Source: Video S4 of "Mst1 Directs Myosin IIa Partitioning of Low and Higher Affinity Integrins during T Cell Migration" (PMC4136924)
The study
The authors use mice homozygous for a chemically induced mutation in the Mst1 gene (Mst1h/h, L157R) and compare their CD4 T cells with wild-type cells, asking what Mst1 does in chemokine-induced polarization, adhesion, contractility and migration.

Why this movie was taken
It is the second of two live examples of mutant cells; two companion movies show wild-type cells. Purified mouse Mst1h/h CD4 T cells are in a chamber slide coated with the integrin ligand ICAM-1 and exposed to the chemokine CCL19. Imaging is differential interference contrast (DIC): a single greyscale panel with no fluorescent marker, so light and dark shading reflects optical gradients, not protein levels. There are 100 frames of 744 by 387 pixels. Frame interval, total duration and scale are not stated, and no clock or scale bar is visible in the first and last frames. Background objects sit at different positions in those two frames, so the field of view seems to have been moved; this is inferred from the frames, not stated.

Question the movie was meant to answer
What do the shape and movement of Mst1h/h CD4 T cells look like over time on ICAM-1 with CCL19?

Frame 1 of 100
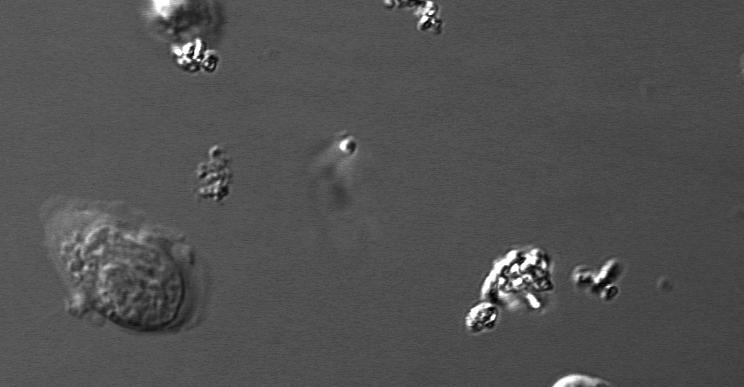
A CD4 T cell migrates by turning a chemokine signal into front-back polarity. CCL19 binds the receptor CCR7, and signalling through G proteins and small GTPases such as Rap1 activates the integrin LFA-1, which grips the ICAM-1 coating. Actin polymerization, driven largely by Rac, then pushes out a thin leading edge, while myosin II contracts the rear and pulls the trailing uropod free. In other work, Mst1 acts downstream of Rap1 and its partner RAPL, helping to place LFA-1 and control the actin machinery. These cells carry mutant Mst1, so the movie probes whether they can still polarize, contract, detach and advance.

At the start, the one clearly resolved cell is attached and spread, and it looks asymmetric. It extends a thin, nearly smooth sheet, probably an actin-rich lamella, beyond one side of a thick, granular body. A large rounded contour in that body, on the side away from the broad sheet, is probably the nucleus. A narrower flat rim borders that opposite side, and a small knob protrudes at the flank, so the rear is not clearly defined. The bright, knobbly clusters nearby are probably debris or dying cells. One frame cannot show whether the sheet is advancing or the cell is moving.

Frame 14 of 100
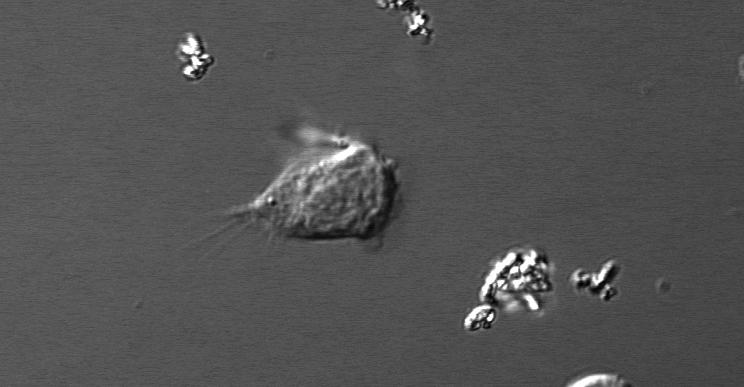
The mutant cell has set up a front-back axis and is crawling on the ICAM-1. Its body advances steadily by more than its own length against large clusters that stay put, so this is real migration. The side that carried the broad sheet became the back, and the opposite, nuclear side with the flat rim now leads.

As the cell advances, the old sheet is drawn into a point and folds away, and the rear converges on the small knob that was already present at the flank. That knob becomes the tail tip, with thin retraction fibres fanning out behind it. These are probably membrane tethers held by LFA-1 still bound to ICAM-1 while myosin II pulls the rear in. At the front, a thin lamella spreads, narrows, spreads again and is now almost gone, suggesting uneven bursts of actin assembly.

The advancing edge pushes a loose granular cluster off its place, and the cluster tumbles ahead and drifts away. The cell then meets a small particle that already carries a hazy plume. The particle holds its position while the plume is swept back along the flank, so it may be dragging on the cell.

So mutant Mst1 does not abolish polarity or movement here, though whether either is weakened needs the wild-type movies.

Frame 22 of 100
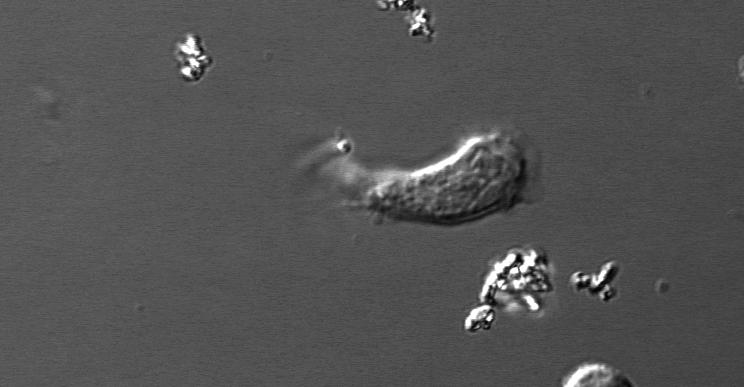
The mutant cell completes a contract-and-extend cycle. Its tapered rear first pulls in, leaving a small knob with a few fibres, and the body rounds up. The rear adhesions have evidently let go of much of the ICAM-1, probably under myosin II contraction, so mutant Mst1 does not block rear retraction here.

As the body compacts, a thin, ruffled lamella fans out ahead, probably by Rac-driven actin assembly. The granular body then surges into it, stretching the cell into a long, bent shape with only a narrow rim left in front. Protrusion therefore leads and body transport follows in a burst, unlike the steadier advance before.

The flank particle stays put while the cell leaves, joined to its rear by a stretched, blurred strand. This supports the suspected drag: the strand is probably tethered membrane or a uropod lifted above the focal plane, and its pull may contribute to the elongation and bend.

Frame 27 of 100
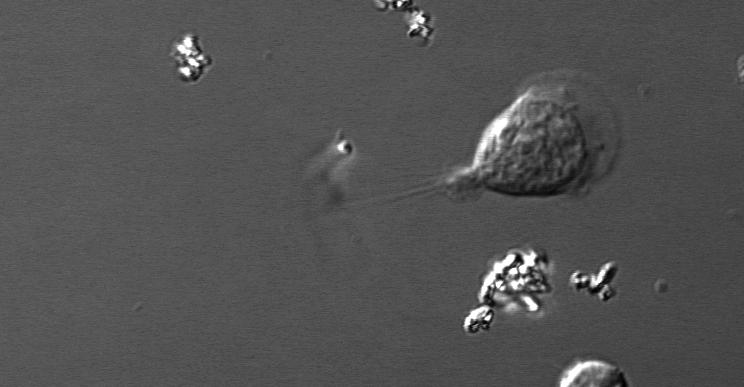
The mutant cell frees its rear and rebuilds a broad leading edge. The blurred strand to the particle gives way first. It shrinks to a hazy patch on the knob-like rear and leaves with the cell, while the haze still beside the particle looks like the plume it carried before the cell arrived. No membrane is therefore seen to stay behind; the strand was probably a lifted part of the rear that stuck briefly and was pulled off.

The long, bent body then shortens into a teardrop as the rear closes up faster than the body's front advances, probably under myosin II contraction with some elastic recoil. The front at first only ruffles. A thin lamella then emerges and widens steadily into a fan, probably by actin assembly, and the granular body follows. The fan also wraps around one flank, and the path bends slightly toward that side.

Retraction fibres lengthen behind the narrow uropod-like rear, reaching back toward ground the cell has left. LFA-1–ICAM-1 bonds probably hold them, so release is incomplete, but these thin tethers do not stop the cell. Mutant Mst1 therefore still permits repeated protrusion and rear retraction here.

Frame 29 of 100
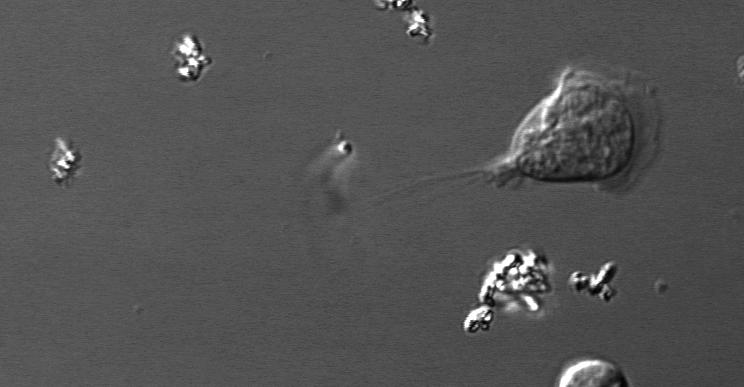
The mutant cell now glides rather than lurches, with front extension, body transport and rear retraction running at similar speeds. The lamella keeps moving onto new ground, the granular body follows close behind, and the knob-like rear keeps up, so the teardrop shape is roughly preserved. Actin assembly at the front is therefore probably well matched to contraction and release at the back for the moment, unlike in the earlier stretch-and-snap cycle.

On the flank where the fan had wrapped, the sheet gathers into a raised ridge beside a smooth, granule-poor margin, probably a ruffle or membrane fold. The body keeps the heading it already had, and lamella also shows on the opposite front corner, so the ridge is not yet steering the cell.

The rear knob shrinks and frays into short fibres. The long retraction fibres still reach back over much of the same ground, so their visible length grows as the tail moves on. Their distal LFA-1–ICAM-1 attachments have probably held, although the thinnest ends may be too faint to follow.

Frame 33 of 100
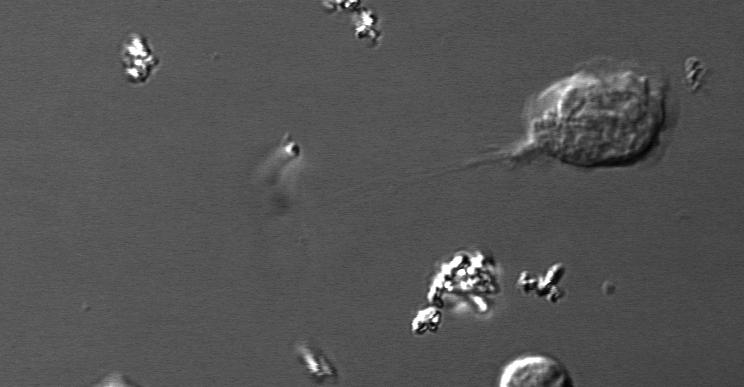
The mutant cell keeps crawling on ICAM-1, but the balanced glide ends as its front slows. Against the fixed clusters (the field itself shifts at the last step), the lamella edge advances steadily, then gains much less ground while the granular body keeps moving into it, leaving only a narrow leading rim. Actin-driven protrusion has probably weakened, or adhesion to new ground lags. The body's rear slows too.

As this happens, the teardrop rounds up. The smooth margin on the ridged flank bulges outward, and a thin sheet fringes that side. The path nevertheless stays on the same line, so this sideways spreading changes the cell's shape without turning it. The ridge travels with the cell and may be a membrane fold or the nuclear border.

The uropod-like knob draws out into a frayed stalk. Its fibres straighten and still reach distant ground the cell has left. LFA-1 bonds probably still anchor them, adding drag without stopping the cell.

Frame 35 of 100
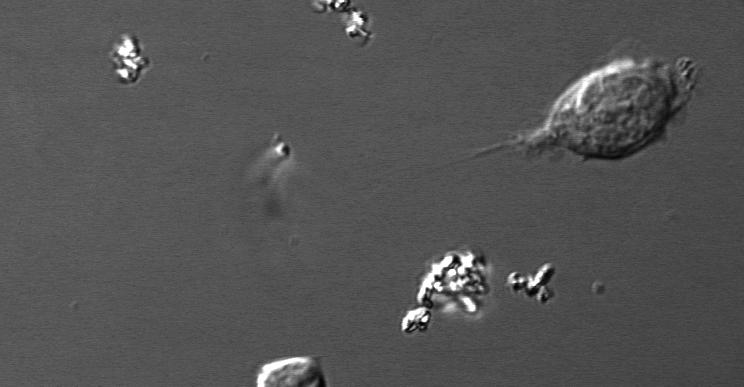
The mutant cell pushes out its front again, so the slowdown just described was a pause. The narrow leading rim becomes a ragged, ruffled lamella, probably through renewed Rac-driven actin assembly. It advances over the ICAM-1 until it reaches, and appears to fold around, a small stationary particle, though overlap in depth cannot be excluded.

The granular body follows, and its rear catches up slightly faster than its front. The bulging smooth flank flattens and the rounded cell tapers into a lemon shape. Myosin II contraction probably helps draw the rear in. The long axis tilts toward the ridged flank, but this mostly lines the body up with the path it is already following, so it is a change of shape more than of course.

At the uropod-like stalk, short ragged fibres remain splayed beside the body. The long retraction fibres merge into one straight strand that fades much nearer the cell; either distant LFA-1 bonds released or the strand thinned beyond detection. Its straightness suggests it is still under tension.

The round neighbour seems to jump sideways and turn blocky, but only because the field moved while this frame was being recorded; it is the same cell in the same place.

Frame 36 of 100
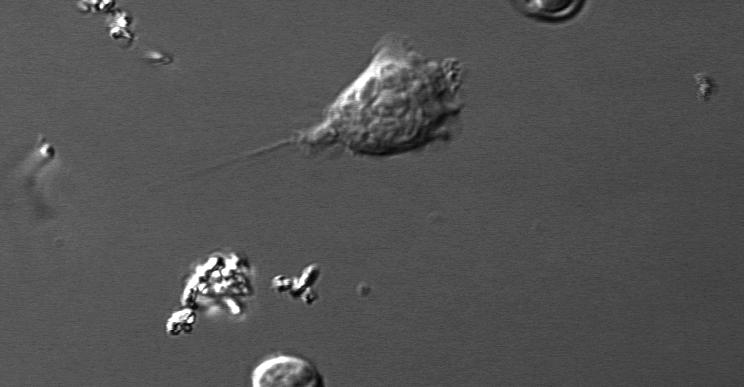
The mutant cell splits its protrusion among several sites while its front gains little ground. Relative to the fixed clusters (the field was moved again), the front remains at the stationary particle, which now sits within its ragged edge. The sheet on the ridged flank becomes a distinct peak, and blunt projections form beyond the particle at the opposite front corner. Actin assembly is probably competing between these sites, perhaps because the particle is an obstacle, so a turn is not settled.

The granular body's rear still moves forward, widening the lemon shape into a triangle over a narrow stalk. Myosin II contraction and spreading at the front could both contribute. The smooth nuclear contour is harder to see, but refocusing may explain this.

The retraction fibre can again be followed far behind the cell, so the shorter visible strand in the last note probably reflected faintness rather than release. Its straight course fits continued anchorage, probably through LFA-1, although mutant Mst1 cannot be blamed without comparison with wild-type cells.

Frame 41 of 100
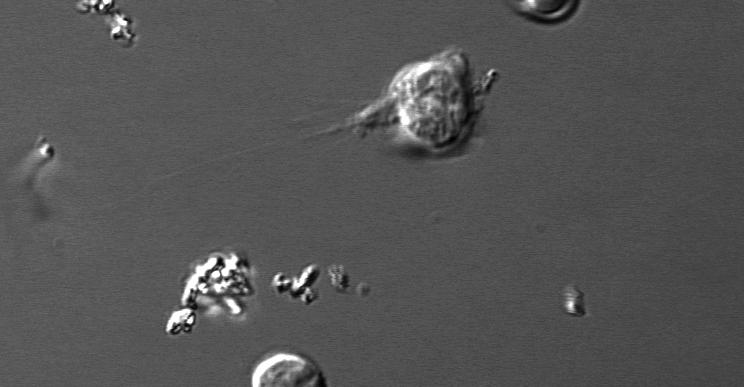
The mutant cell shifts from spreading to contraction. Its granular rear draws in faster than its front advances, and the wide triangle compacts into a rounded, thicker-looking body, with the steepest change at the end. Myosin II contraction, with loosening of adhesions under the body, probably drives this. Travel slows to about half its earlier rate per frame. The blurred margin on the flank opposite the ridge suggests that part of the cell has lifted away from the ICAM-1, though a focus change could contribute.

The competing protrusions do not last. The peak on the ridged flank sinks into a smooth shoulder and the blunt projections give way to a thin sheet, before a small rounded lobe, perhaps a ruffle or bleb, rises at the ridged-side front corner. Despite that lobe, the path bends by roughly 15 degrees away from the ridged flank.

The front particle now moves forward with the cell, so it is not the fixed obstacle I suggested; it is probably pushed or stuck to the membrane.

The stalk lengthens behind the compacted body and its single strand resolves into several fibres, one still reaching distant ground, so rear anchorage persists.

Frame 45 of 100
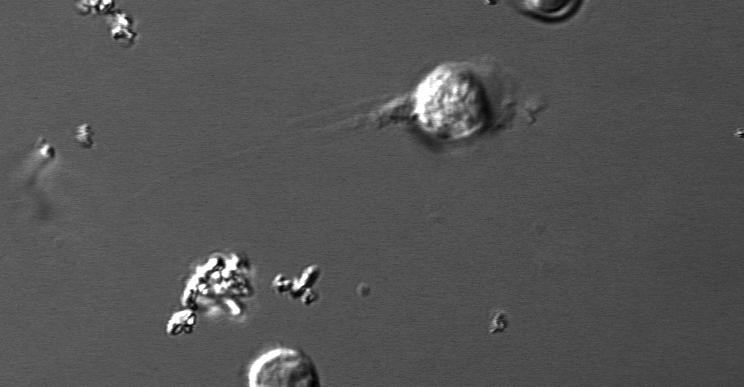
The mutant cell finishes its contraction and starts to protrude again, much as in the earlier contract-and-extend cycle. The granular body's rear still gains on its front, while the lobe sinks away and the blurred flank, after spreading briefly, draws in. The body ends nearly spherical and probably taller, consistent with myosin II-driven cortical tension and reduced contact with ICAM-1, though refocusing may add to the change.

A faint thin sheet then appears ahead of the body and widens abruptly at the end. This is probably a new actin-driven lamella; it spans the front, and the path does not bend further.

The stalk moves forward with the body, but its fibres still reach back over distant ground, so rear release remains incomplete without stopping the cell. The particle tumbles toward the ridged flank rather than riding steadily at the front. A fainter one later lies ahead; if it is the same particle, its attachment is loose, but other particles are drifting through the chamber.

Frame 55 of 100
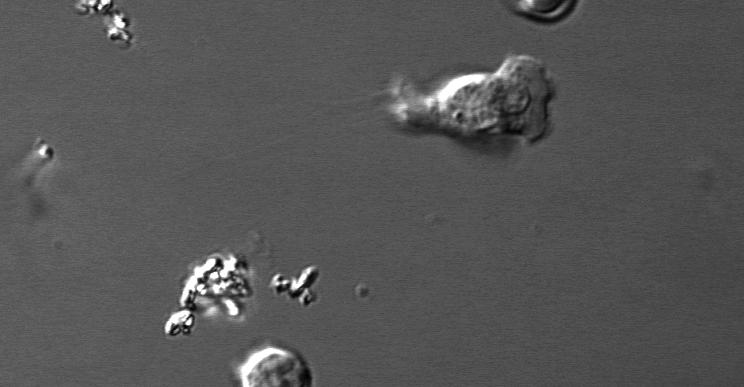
The mutant cell reverses its rounding and re-spreads, confirming that the thin sheet in the last note was a new lamella. The lamella widens first, while the body is still round. The body then lengthens both ways, its rear slumping back over part of the stalk region. That rear flank is bright and blurred, so it probably lies above the ICAM-1 rather than gripping it, and falling cortical tension may let cytoplasm flow back. The lamella extends again, probably by actin assembly, before its front stalls over the last few frames.

The rounded contour, probably the nucleus, keeps moving forward through this stall. The forward sheet therefore narrows as the body fills it, while a lobe spreads sideways at the front corner facing the nearer round neighbour. Protrusion has shifted sideways, though a turn is not yet established.

Behind, the stalk reforms as a blurred, uropod-like knob that ends ragged and joined by a neck, perhaps partly lifted off the substrate. It gains little ground. The distant fibres fade, but release is uncertain given their earlier reappearance. This cycle has so far produced more reshaping than net travel.

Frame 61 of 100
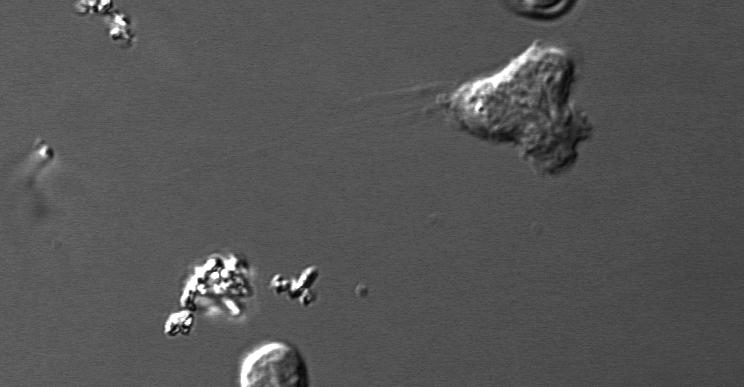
The mutant cell splits its front into two competing protrusions while finally drawing in its rear. The lobe facing the nearer round neighbour spreads first as a hazy sheet, probably a ruffle lifted off the ICAM-1, then sharpens and fills with granular cytoplasm. A second, ragged lobe grows steadily on the opposite corner, leaving a cleft between them, so the one-sided shift I described did not last. Rac-driven actin assembly is probably active at both sites, without one yet dominating. The second lobe stays more ruffled and reaches slightly farther ahead, but a turn is not established.

The blurred uropod-like knob curls out of focus, then shrinks rapidly into the body, leaving a small frayed tip. Myosin II contraction or falling membrane tension could explain this. The granular body's rear gains only modest ground, and late on the body flattens into a broad triangle, suggesting wider contact with ICAM-1.

The retraction fibres are visible again over distant ground, so their earlier fading was not full release.

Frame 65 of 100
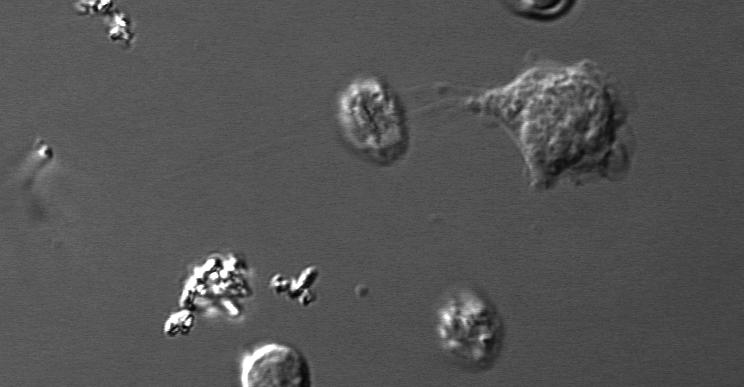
The mutant cell settles the competition between its two lobes by protruding from the cleft between them, so its front is single again. A small sheet appears beside the cleft, then fans out abruptly as a thin, folded lamella, probably a burst of Rac-driven actin assembly. Granular cytoplasm fills in behind it, leaving a narrow rim and one rounded flap. The lobe facing the round neighbour flattens into a broad shoulder, while the ragged lobe's tip hardly advances and is left as a pointed flank corner, probably held by LFA-1.

The edge between this corner and the tail becomes smoothly concave, as expected for membrane under tension between two anchors. The body loses relief, suggesting flatter, wider contact with ICAM-1. The frayed tail moves forward about as far as the front, so the cell makes net progress again, although its retraction fibres persist.

Two granular cells appear and shift far between frames, one ending over the fibres; they are probably drifting and settling, not crawling.

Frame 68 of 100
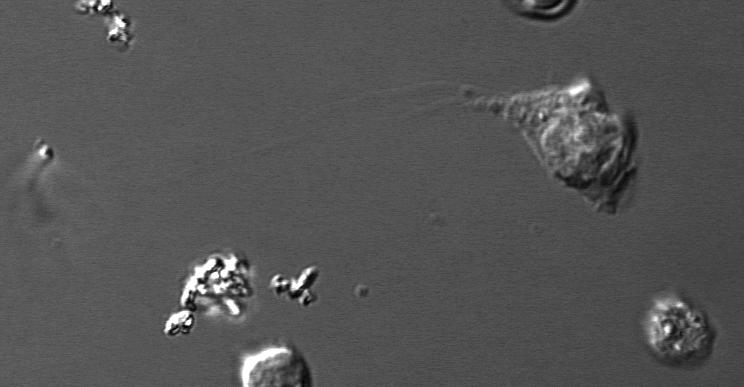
The mutant cell bends its axis away from the nearer round neighbour, the clearest sign so far of a turn. The new lamella first pulls back into steep, curled folds, suggesting that its edge lost or never gained firm grip on the ICAM-1. The pointed flank corner also draws in, so its suspected LFA-1 anchorage was only temporary. The granular body and probable nucleus then shift obliquely, and a tapered, ragged projection grows from the front corner on the side away from that neighbour. Local actin assembly probably drives this projection, although it is narrow and folded rather than a stable fan.

On the neighbour-facing side, the broad shoulder sharpens into a peak and then shrinks to a compact, thicker-looking fold, probably as myosin II contraction gathers membrane there.

The tail gains little ground and stretches into a longer granular stalk, its fibres still trailing, so the body reorients faster than the rear releases. The cell that lay over the fibres is displaced, supporting drift.

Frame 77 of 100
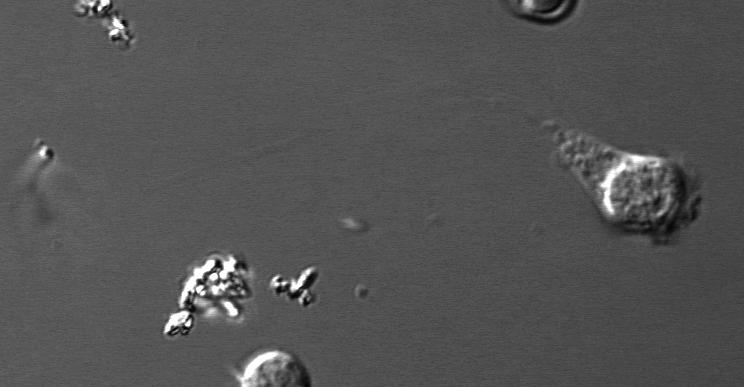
The mutant cell commits to the turn and completes another protrude-then-retract cycle along its new axis, away from the nearer round neighbour. An extremely thin sheet first appears beside the ragged projection, probably from new actin assembly. A granular lobe then pushes into it, leaving a waist between the lobe and the rounded, probable nuclear contour.

The waist disappears as the body elongates, and the rounded contour ends up at the front with granular cytoplasm tapering behind it. The nucleus may have deformed as it moved forward, although DIC cannot separate it clearly from thick cytoplasm. A blurred bulge on the neighbour-facing flank soon vanishes, consistent with a brief bleb or raised ruffle.

The front then slows, leaving only frayed ruffles, while the stalk shortens and its tip catches up, probably through myosin II contraction and loosening LFA-1 bonds. Faint fibres still mark the old path, so some rear tethers probably persist. Mutant Mst1 therefore does not prevent reorientation followed by rear retraction here.

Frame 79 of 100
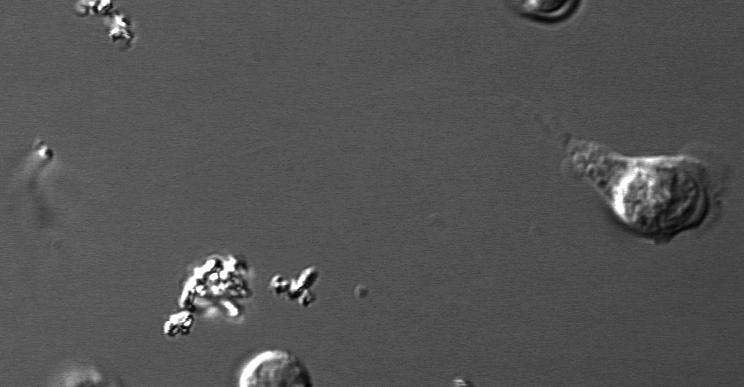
The mutant cell starts protruding again after the stall, with its front and rear advancing together. The frayed ruffles at the front first give way to a smoother curved rim. Granular cytoplasm then moves into that rim, leaving a rounded edge with one small point, while an extremely faint sheet spreads ahead. This sheet is probably a new actin-driven lamella lying flat on the ICAM-1, replacing ruffles that had gained little grip.

The sheet is broadest at the front corner facing the nearer round neighbour, and the flank on that side straightens toward it, as if under tension. Protrusion may therefore be swinging partly back, so the turn is no longer deepening.

The granular stalk shortens as its tip moves forward faster than the rear of the probable nuclear contour, consistent with myosin II contraction and adhesion release. Ragged remnants trail just behind the tip and a thin fibre continues beyond them, so rear detachment remains incomplete without stopping the cell.

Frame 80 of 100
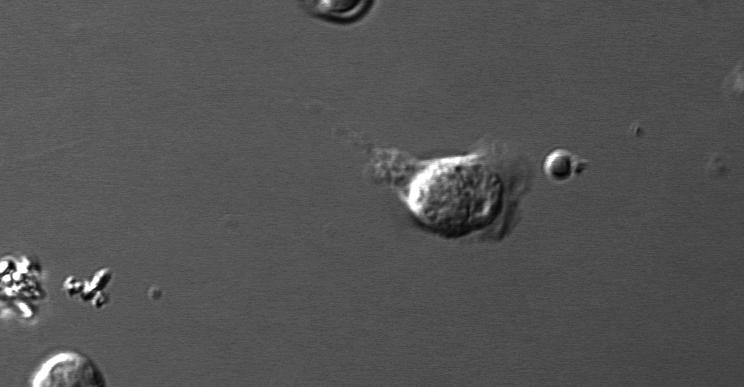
The mutant cell widens its new lamella while its body barely advances, so protrusion again runs ahead of body transport. Measured against the fixed clusters (the field was moved again), the faint sheet gains a little ground and now wraps the whole front. The small point on the side away from the nearer round neighbour is gone, and a folded flap stands at that front corner instead. Actin assembly is probably active along the entire edge, which weakens my suggestion that protrusion was swinging back toward the neighbour.

The granular body becomes rounder and more sharply set off from both sheet and stalk, perhaps through cortical contraction. The stalk's tip moves forward slightly and the stalk itself turns hazy, so it may have thinned or lifted, although a focus change could contribute. Ragged remnants and a thin fibre stay on the old path, consistent with persistent LFA-1 tethers.

The small round object ahead was previously outside the field, so its presence is not evidence of arrival.

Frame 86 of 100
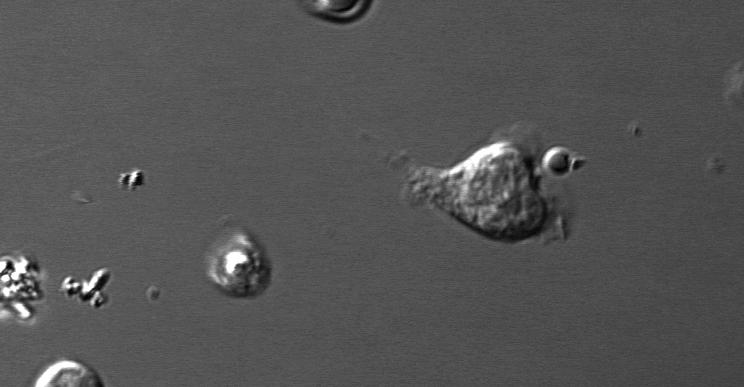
The mutant cell turns its thin lamella into body advance, then meets the small round object, and its front divides around it. Granular cytoplasm surges into the sheet first, erasing the rounded outline and spreading the body into a broad triangle. Its path swings back close to the line it followed before the turn. The sheet meanwhile buckles into ruffles, with a folded lobe on the side facing the nearer round neighbour, and a short pointed projection reaches toward the object.

The front then flattens beside the object, which hardly moves, so it may be a local obstacle, though actual contact is uncertain. By the end, a granular lobe bulges forward to the object's near edge on the side away from the neighbour, behind a thin, creased sheet that reaches alongside it, while a fainter sheet fringes the opposite corner. Actin assembly probably continues at both sites, with more cytoplasm moving into the first.

The stalk's tip advances almost as far as the body's front, so contraction and rear release roughly keep pace despite lingering fragments on the old path. The granular cell that appears behind comes into focus as it shifts, consistent with drifting and settling.

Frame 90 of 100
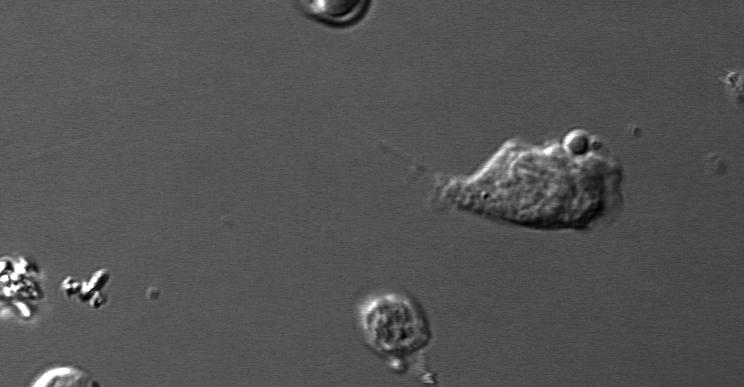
The mutant cell gets past the small round object by merging its divided front and shoving the object aside. The granular lobe on the side away from the nearer round neighbour advances first. A thin sheet then bridges the cleft to the neighbour-facing shoulder, and granular cytoplasm fills it, leaving one blunt front with a narrow rim. Actin assembly probably spread across the cleft before the body flowed in.

The object shifts forward and toward the neighbour-facing flank, then roughly stops beside or over that edge while the front passes. The fragment on it changes position, suggesting rolling, so the object was a loose, movable obstacle rather than the fixed one I suggested.

The tapered rear advances only about half as far as the front, so the cell elongates and contraction lags behind protrusion. A small knob and fibre behind the tail also shift forward, so these nearby remnants are probably being dragged rather than firmly held by LFA-1, although more distant tethers cannot be excluded.

